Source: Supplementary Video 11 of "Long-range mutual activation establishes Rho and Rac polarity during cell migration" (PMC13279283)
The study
The authors ask how the activities of two GTPases, Rac and Rho, are arranged within a cell, using optogenetics, mechanical perturbation and modelling in cultured cells, and chemoattractant stimulation of primary human T cells.

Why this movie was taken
It is the example of T cells with no inhibitor, before and after the chemoattractant CCL19 (25 nM in the caption) is added to the well. The cells are CD4+ T cells from healthy donors, serum-starved overnight and plated on fibronectin-coated glass. They express Pak-PBD-mCherry, a biosensor that binds active Rac (it can also bind active Cdc42). There is one panel of spinning-disc confocal images, with biosensor signal in red on white; darker red means more signal. More than one cell is in view. The label "+CCL19" is absent in the first frame and present in the last. The methods say CCL19 is added after 90 s of imaging and frames are normally 30 s apart. The printed clock runs from 0 to 720 s. No scale is given.

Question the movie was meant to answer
Do the cells' shape and the amount or distribution of the Rac biosensor change after CCL19 is added, and if so when, where and for how long?

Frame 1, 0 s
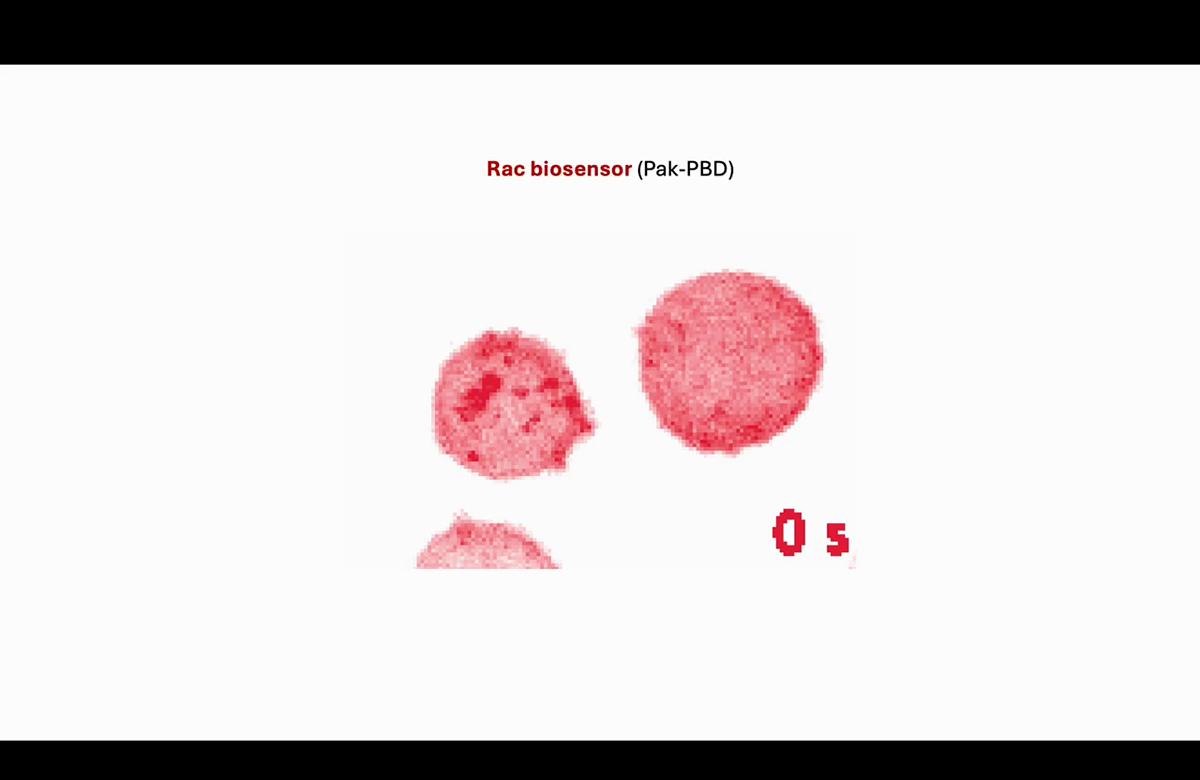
These CD4+ T cells are resting before chemoattractant arrives, and none has yet formed a clear front and rear. From other work, CCL19 binds the receptor CCR7, which signals through Gi and exchange factors such as DOCK2 to load Rac with GTP. Active Rac drives branched actin assembly and protrusion, while Rho, through ROCK and myosin II, drives contraction, typically at the rear of a migrating T cell. Adding CCL19 to the well tests how cells arrange Rac activity when the cue is not deliberately aimed at one side.

The Pak-PBD sensor is a soluble protein that binds active Rac or Cdc42, so its diffuse signal includes unbound probe, and local enrichment is the better guide to activity. The largest cell is nearly circular, with sensor throughout and modest enrichment along part of its margin, suggesting some basal, weakly asymmetric Rac activity. Its smaller neighbour has short projections on one side, where sensor is concentrated, consistent with small Rac-driven ruffles. It also holds dense patches away from the edge, which could be surface folds, internal membranes or probe aggregates; one frame cannot separate these. The third cell, only partly in view, bears one small bump. The cells therefore start with different baselines, and each must be compared with itself.

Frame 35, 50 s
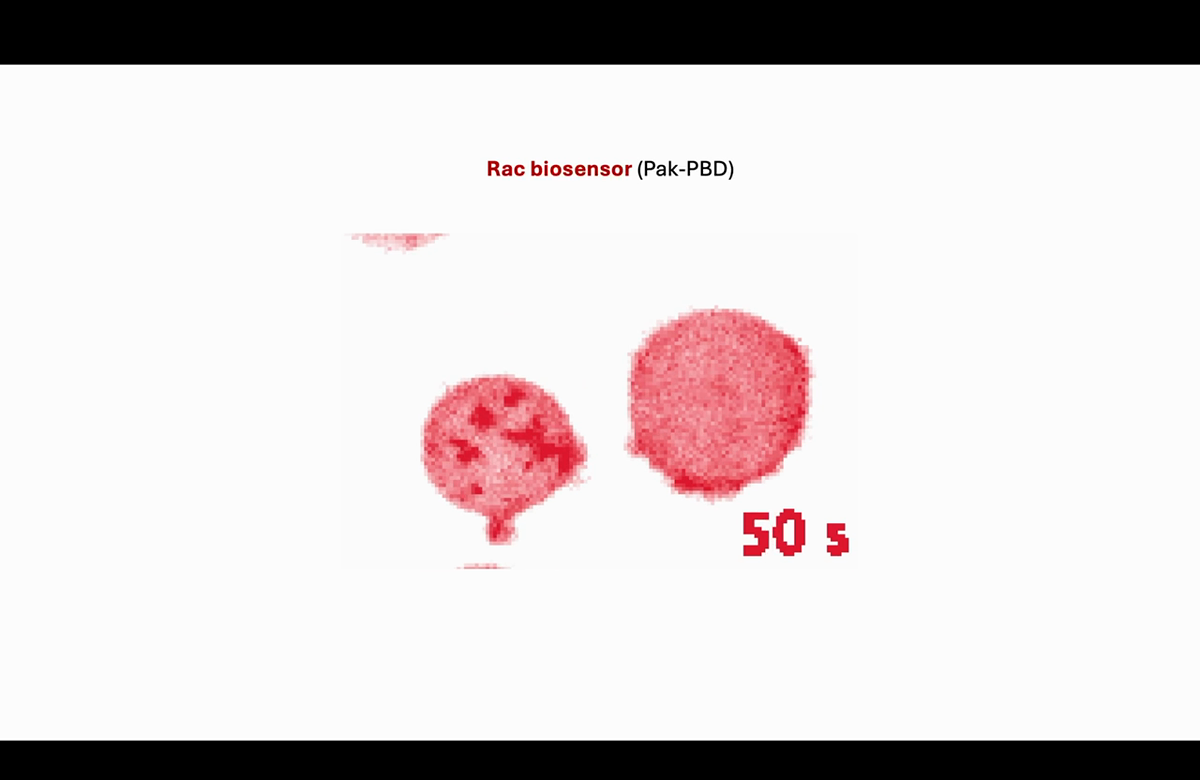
The T cells are already remodelling their edges without added chemoattractant, since the CCL19 label has not appeared, so this is baseline activity. The large cell stays round but concentrates more Pak-PBD in the middle of the weakly enriched arc it had at the start. That local peak is strongest at 30–40 s and has faded to about its starting level by 50 s, leaving the broad arc behind. Active Rac or Cdc42 therefore flickers within a biased stretch of margin, and has not yet produced a broad leading edge.

The smaller cell is less settled: a short spike present at 30–40 s is gone by 50 s, and a knobbed, sensor-containing stalk now projects from roughly the opposite side, toward the third cell. Local actin assembly could make it, as could a pressure-driven bleb filled with probe. Its dense patches rearrange within tens of seconds and gather on the side facing the large cell, which favours mobile folds or membranes over fixed aggregates. All the cells shift together at 50 s, so this is field movement, not migration.

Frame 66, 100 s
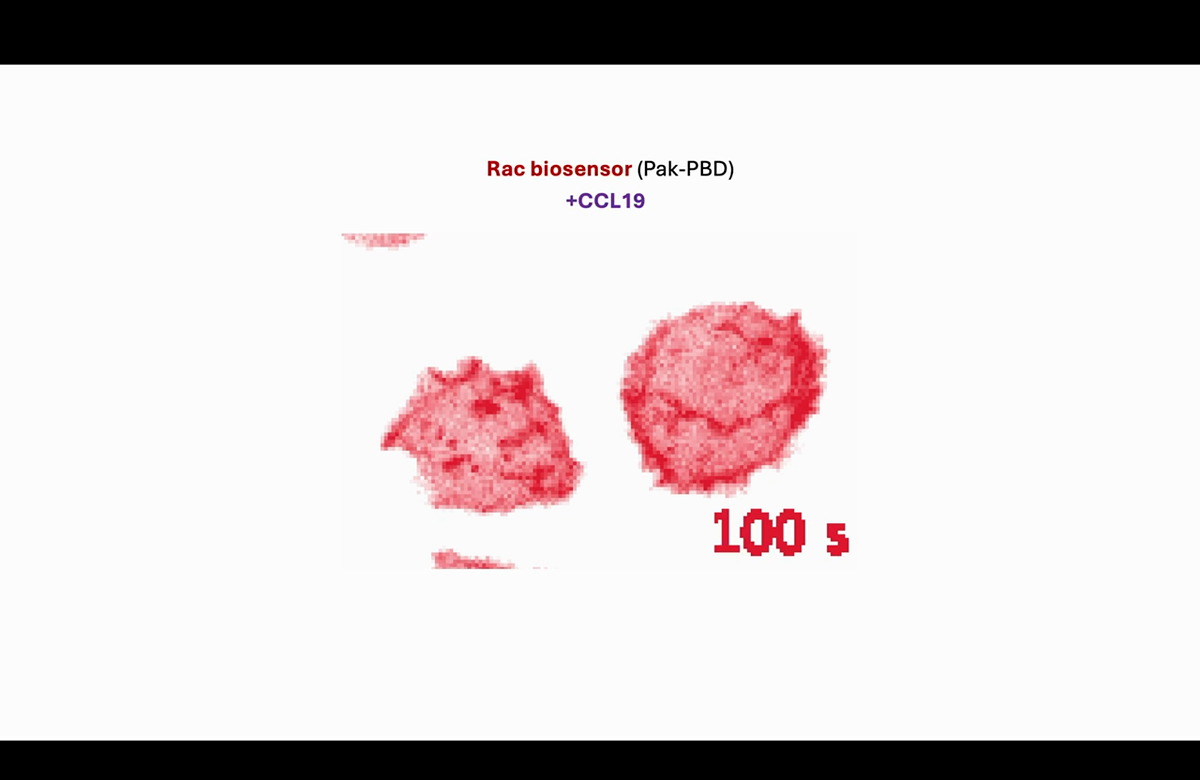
The T cells switch from local, transient edge activity to ruffling, protrusion and spreading as CCL19 arrives. Until 80 s the smaller cell was still resetting, drawing its stalk back in and rounding up. By 90 s, the first labelled frame, it has pushed out a broad, pointed protrusion on the side away from the large cell, and by 100 s it is angular, with several sensor-rich projections. Its footprint is then about a fifth larger than at rest, and the large cell's about a tenth larger.

The large cell enriches Pak-PBD around most of its rim while its interior pales, and by 100 s sensor-rich ridges cross it, probably membrane ruffles. This fits CCR7 signalling activating Rac widely, recruiting probe from the cytosol and driving branched actin, with no single front yet. Flattening as the cell spreads, or a focus shift, could also pale the interior.

The large cell's rim was already strengthening at 80 s, most on the side facing away from its neighbour, within the broad arc enriched at rest, so CCL19 may be amplifying an existing bias. The onset within about 10 s is plausible, since T cells given CCL21, another CCR7 ligand, raise F-actin by 10 s (PMC3912156). Disturbance from adding liquid cannot be excluded; persistence will help separate these.

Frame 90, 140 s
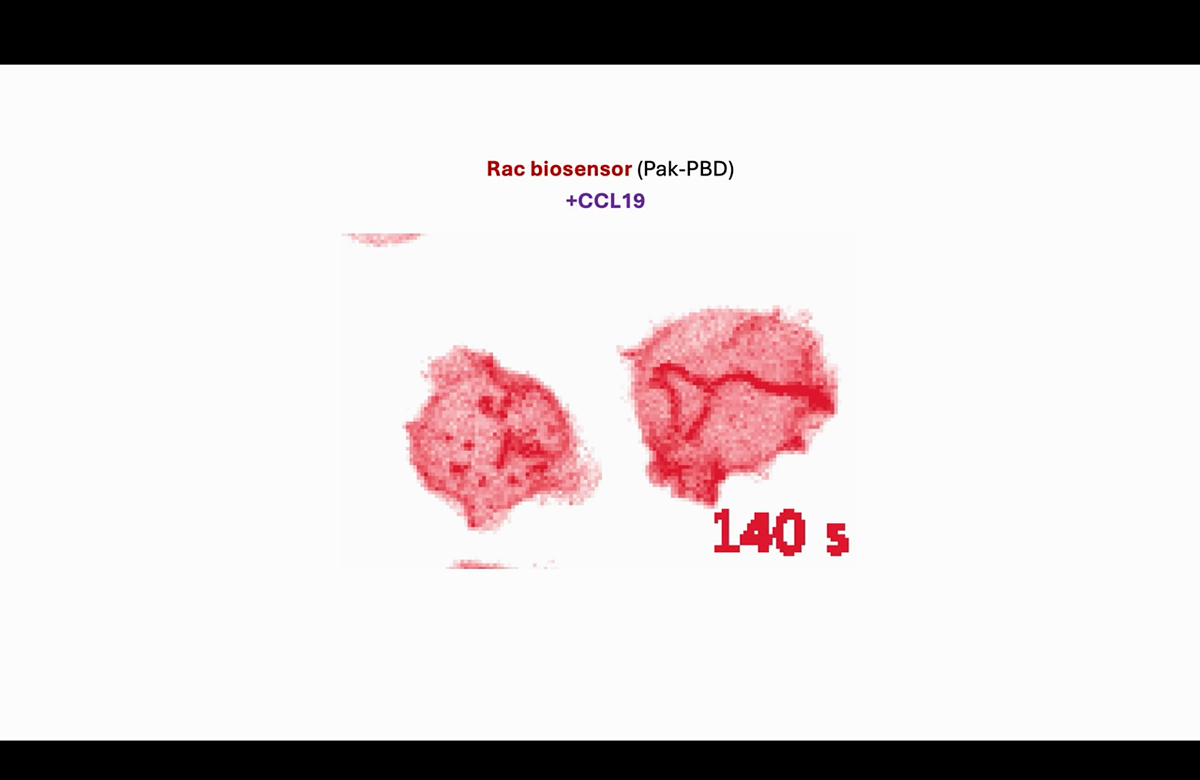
The T cells keep remodelling for 50 s after CCL19 appears, which makes a brief disturbance from adding liquid less likely as the whole explanation, but neither cell has settled on one front. In the large cell, the nearly continuous Pak-PBD rim breaks into local patches. The faint ridge crossing the cell at 100 s sharpens, buckles and sweeps across it, and by 130–140 s it joins a dense spot on the margin. A moving, bending line fits a dorsal ruffle pushed by Rac-driven branched actin, though folded membrane could also darken it by stacking more probe in the light path. The cell also loses its round outline: a thin veil at one edge at 110 s is replaced by other projections, and a sensor-rich lobe builds on the side facing away from it.

The smaller cell withdraws its pointed protrusion by 120 s, then extends several new ones, including a pale fan toward the large cell. The fan's weak signal may mean a thin lamella or a bleb, rather than low Rac activity. Probably several Rac-active zones are competing.

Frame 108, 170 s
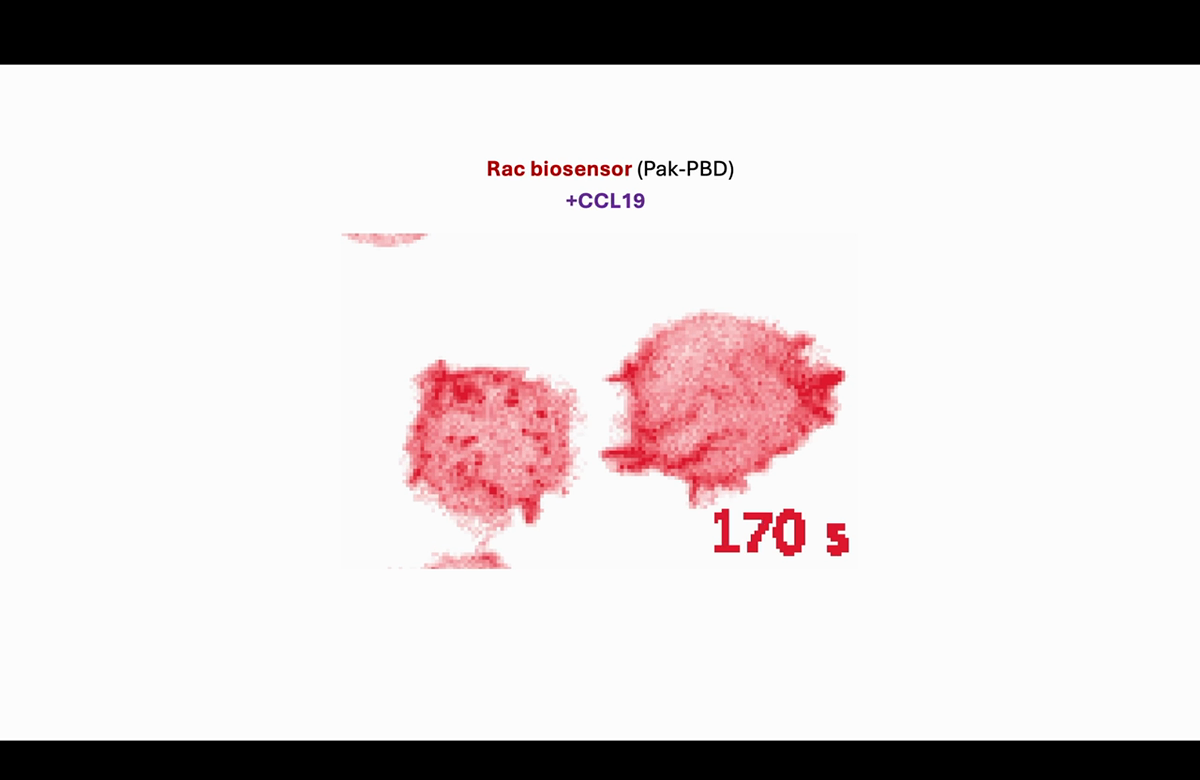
The large T cell is moving its Rac-linked activity from its dorsal surface to two opposite ends, so it is gaining an axis but not yet a single front. Its dorsal ridge lasts through 160 s, then fades to faint folds within 10 s. Meanwhile the basal-looking lobe narrows into a Pak-PBD-rich projection toward the smaller cell, the far end stays dense and spiky, and the margin between them on one side becomes smooth and pale. Branched actin in the ridge probably disassembled; protrusion at both ends may also have pulled the folded membrane flat, though a focus shift could hide a ridge.

The smaller cell loses its fan by 150 s, and its central dense folds break into scattered patches, many near the edge. Small projections and a frayed fringe replace the fan, so its activity remains spread out. By 170 s a thin strand spans the gap to a cell at the field's edge; either cell could have made it.

Remodelling 80 s after the label appears further favours a sustained response to CCL19.

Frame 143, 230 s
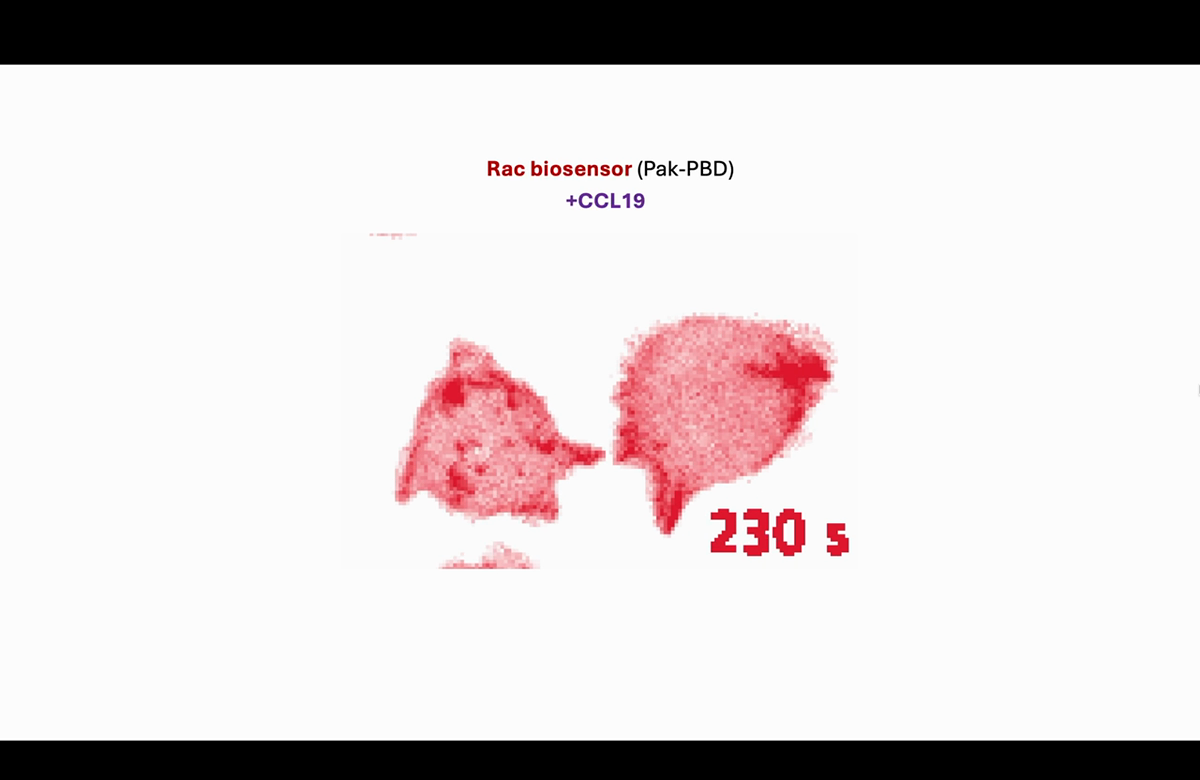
The large T cell holds two opposing Pak-PBD-rich ends for another minute, so the response has become bipolar rather than settling on one front. Its interior stays smooth from 180 s, supporting a real loss of dorsal ruffles over a brief focus shift. The far end stays enriched throughout, spreading into a ragged band by 210 s and then compacting into a wedge by 230 s. The opposite end is less stable: its projection toward the smaller cell is replaced by a tapered one pointing to the side. Rac activity probably reinforces itself locally at each end, but compacted or folded membrane could also concentrate signal. The cell body barely moves.

The smaller cell briefly touches the large cell with a thin strand at 180 s, withdraws it, then sends out several spikes. By 230 s it has fewer, larger points, including a sensor-rich one toward the large cell. Its edges curve inward between them, suggesting anchored tips under cortical tension, possibly from Rho-driven myosin; Rho is not imaged.

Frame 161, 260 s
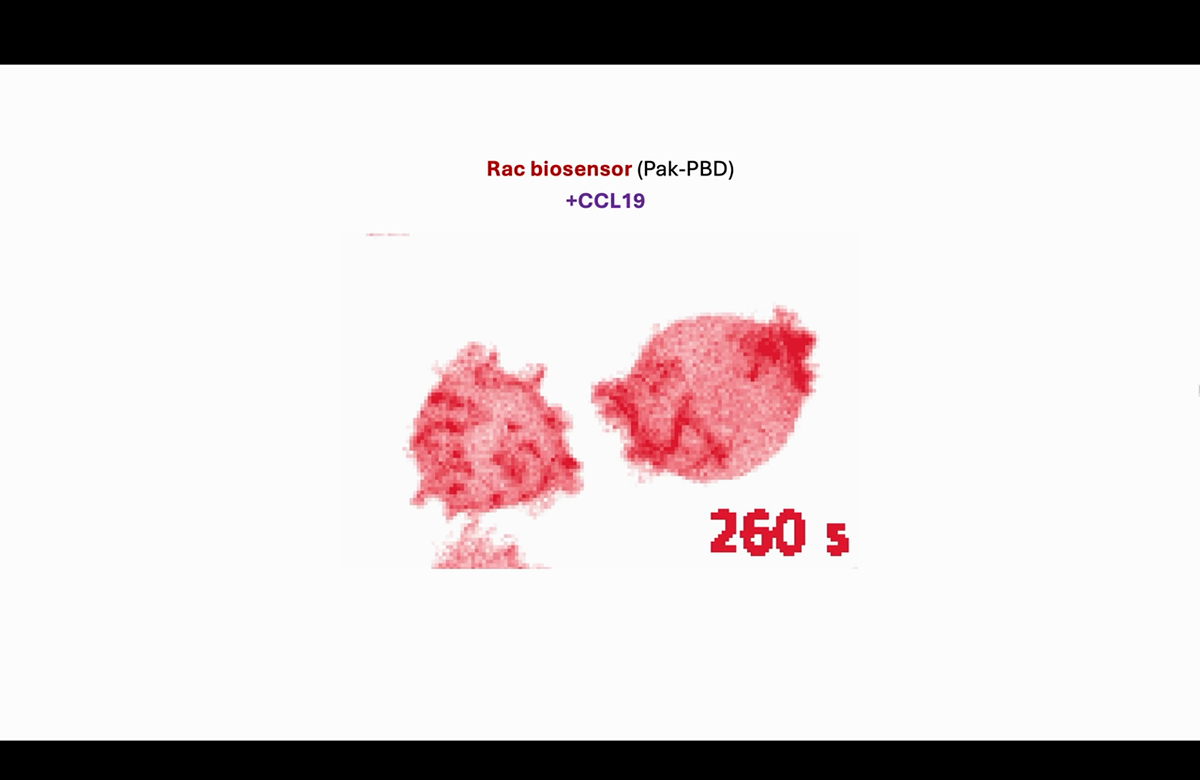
The large T cell keeps two opposing Pak-PBD-rich ends 170 s after CCL19 appears, but each is rebuilt within tens of seconds, so the axis outlasts the protrusions that mark it. At the end near the smaller cell, the tapered projection gives way to short spikes by 240 s. A pale veil with a sensor-rich band behind it is clear by 250 s and gone by 260 s, when bent ridges cross the nearby cell surface. The veil may have been a thin lamella that collapsed or folded back into ruffles; a bleb is also possible, and stacked membrane would exaggerate the ridges' signal. The far end draws into a dense horn, then blunts into a ragged patch. Local Rac feedback probably sustains both ends, with neither winning.

The large cell also draws in between 250 and 260 s: its footprint, enlarged since CCL19 arrived, falls by about a tenth to near its resting size while its interior signal rises. The spreading phase therefore ends before polarity is decided.

The smaller cell loses its long points by 250 s and rounds up with many short projections and scattered internal patches, returning to dispersed activity. The anchoring inferred at 230 s was therefore brief at most.

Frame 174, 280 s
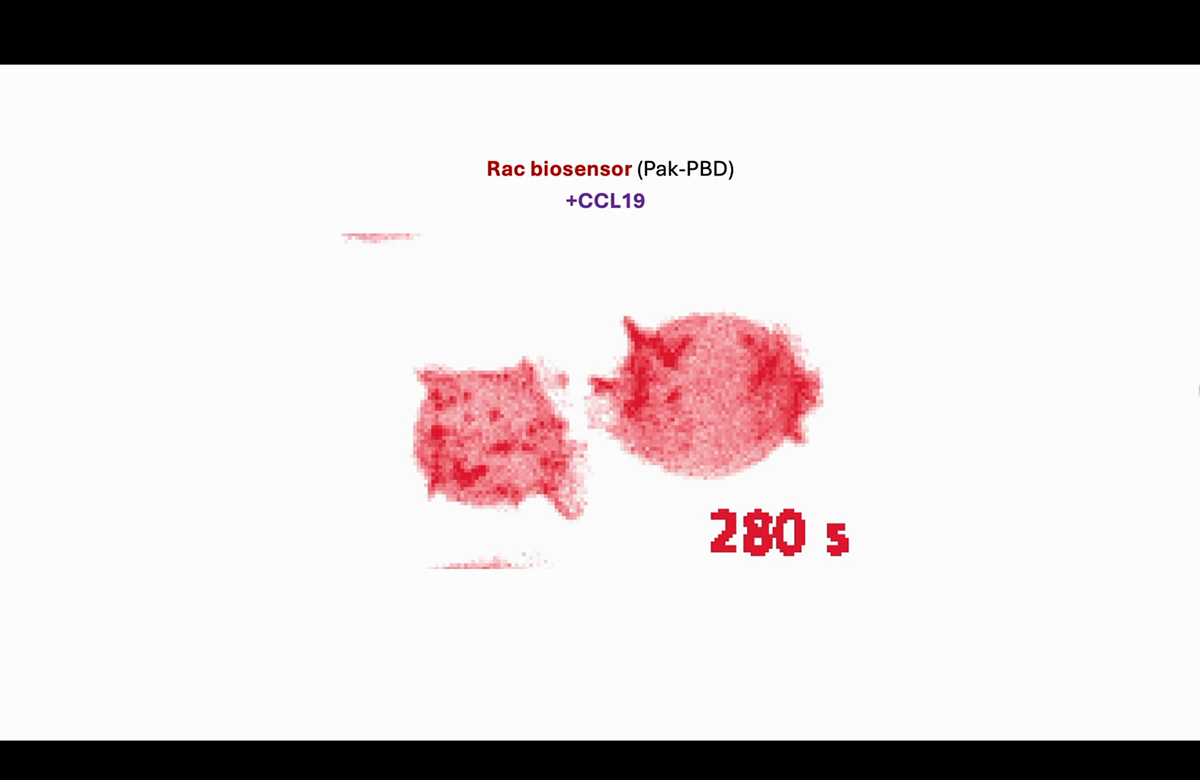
The large T cell keeps two Pak-PBD-rich ends 190 s after CCL19 appears, but the axis joining them turns. At the end near the smaller cell, the bent ridges shrink by 270 s and are gone by 280 s, while a dense patch builds on the other shoulder and sends out a spike. The far end's patch spreads along the margin, then settles further round in the same rotational sense, so the ends stay roughly opposed. Active Rac zones probably migrate by reinforcing new neighbouring membrane as old sites shut down. Membrane tension or contractile flanks could keep the zones apart, although physical rotation of the cell would look similar.

The smaller cell goes from rounded to four-cornered by 280 s, with straighter edges that again suggest brief anchoring under tension. A weak-signal fringe and a rounded lobe, either thin lamella or bleb, appear on its side facing the large cell, but its internal patches remain scattered, so it still lacks a stable axis.

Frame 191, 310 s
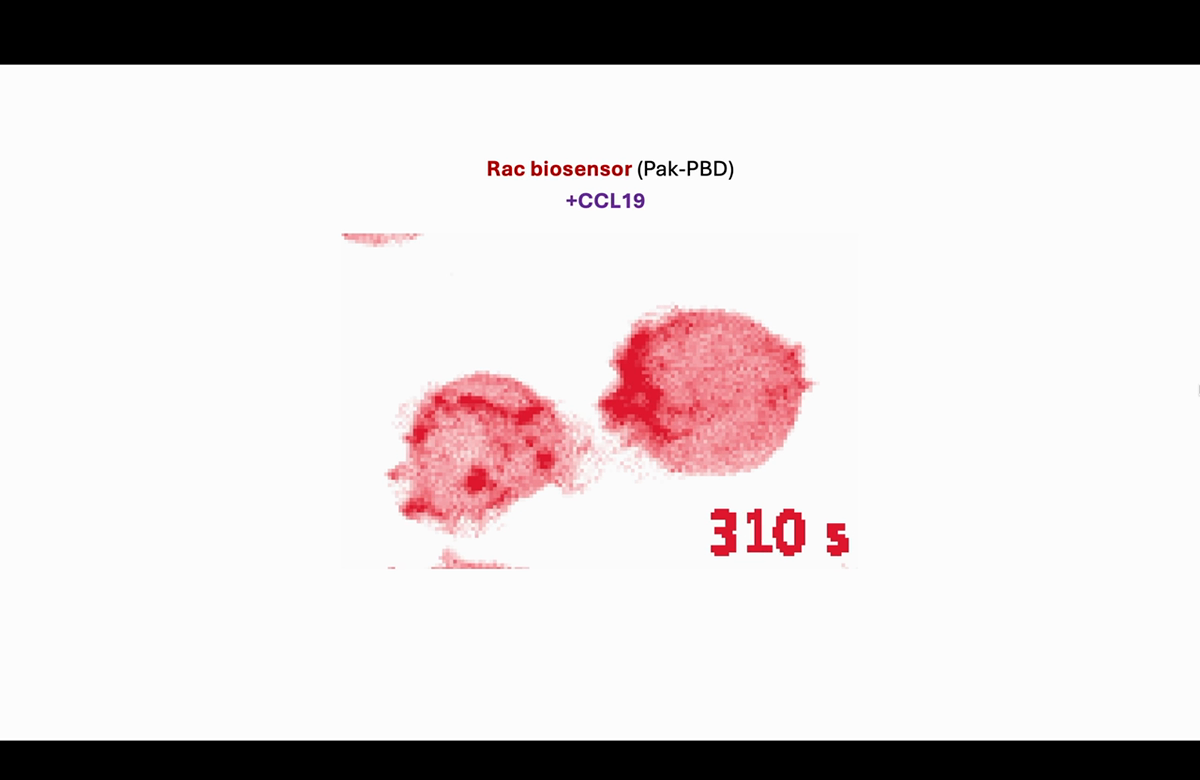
The large T cell breaks its bipolar balance 220 s after CCL19 appears, with the Pak-PBD-rich end near the smaller cell becoming dominant. By 290 s that end gathers its separate patches into a dense wedge, while the far end shrinks to a weaker patch. The wedge narrows to a spiked point at 300 s, then spreads into a ragged band along the margin by 310 s, when the far end has little enrichment left and only small spikes. Probably one Rac zone has outcompeted the other, through limited shared activators or membrane tension spreading from the stronger protrusion. Folded membrane could exaggerate the band, and the cell has polarised its signal without yet migrating.

The smaller cell loses its corners by 290 s and rebuilds internal ridges, probably ruffles. It pushes a knob toward the large cell at 300 s, replaced by a faint, diffuse fringe at 310 s. Sensor-rich projections on its opposite side show that it remains multipolar.

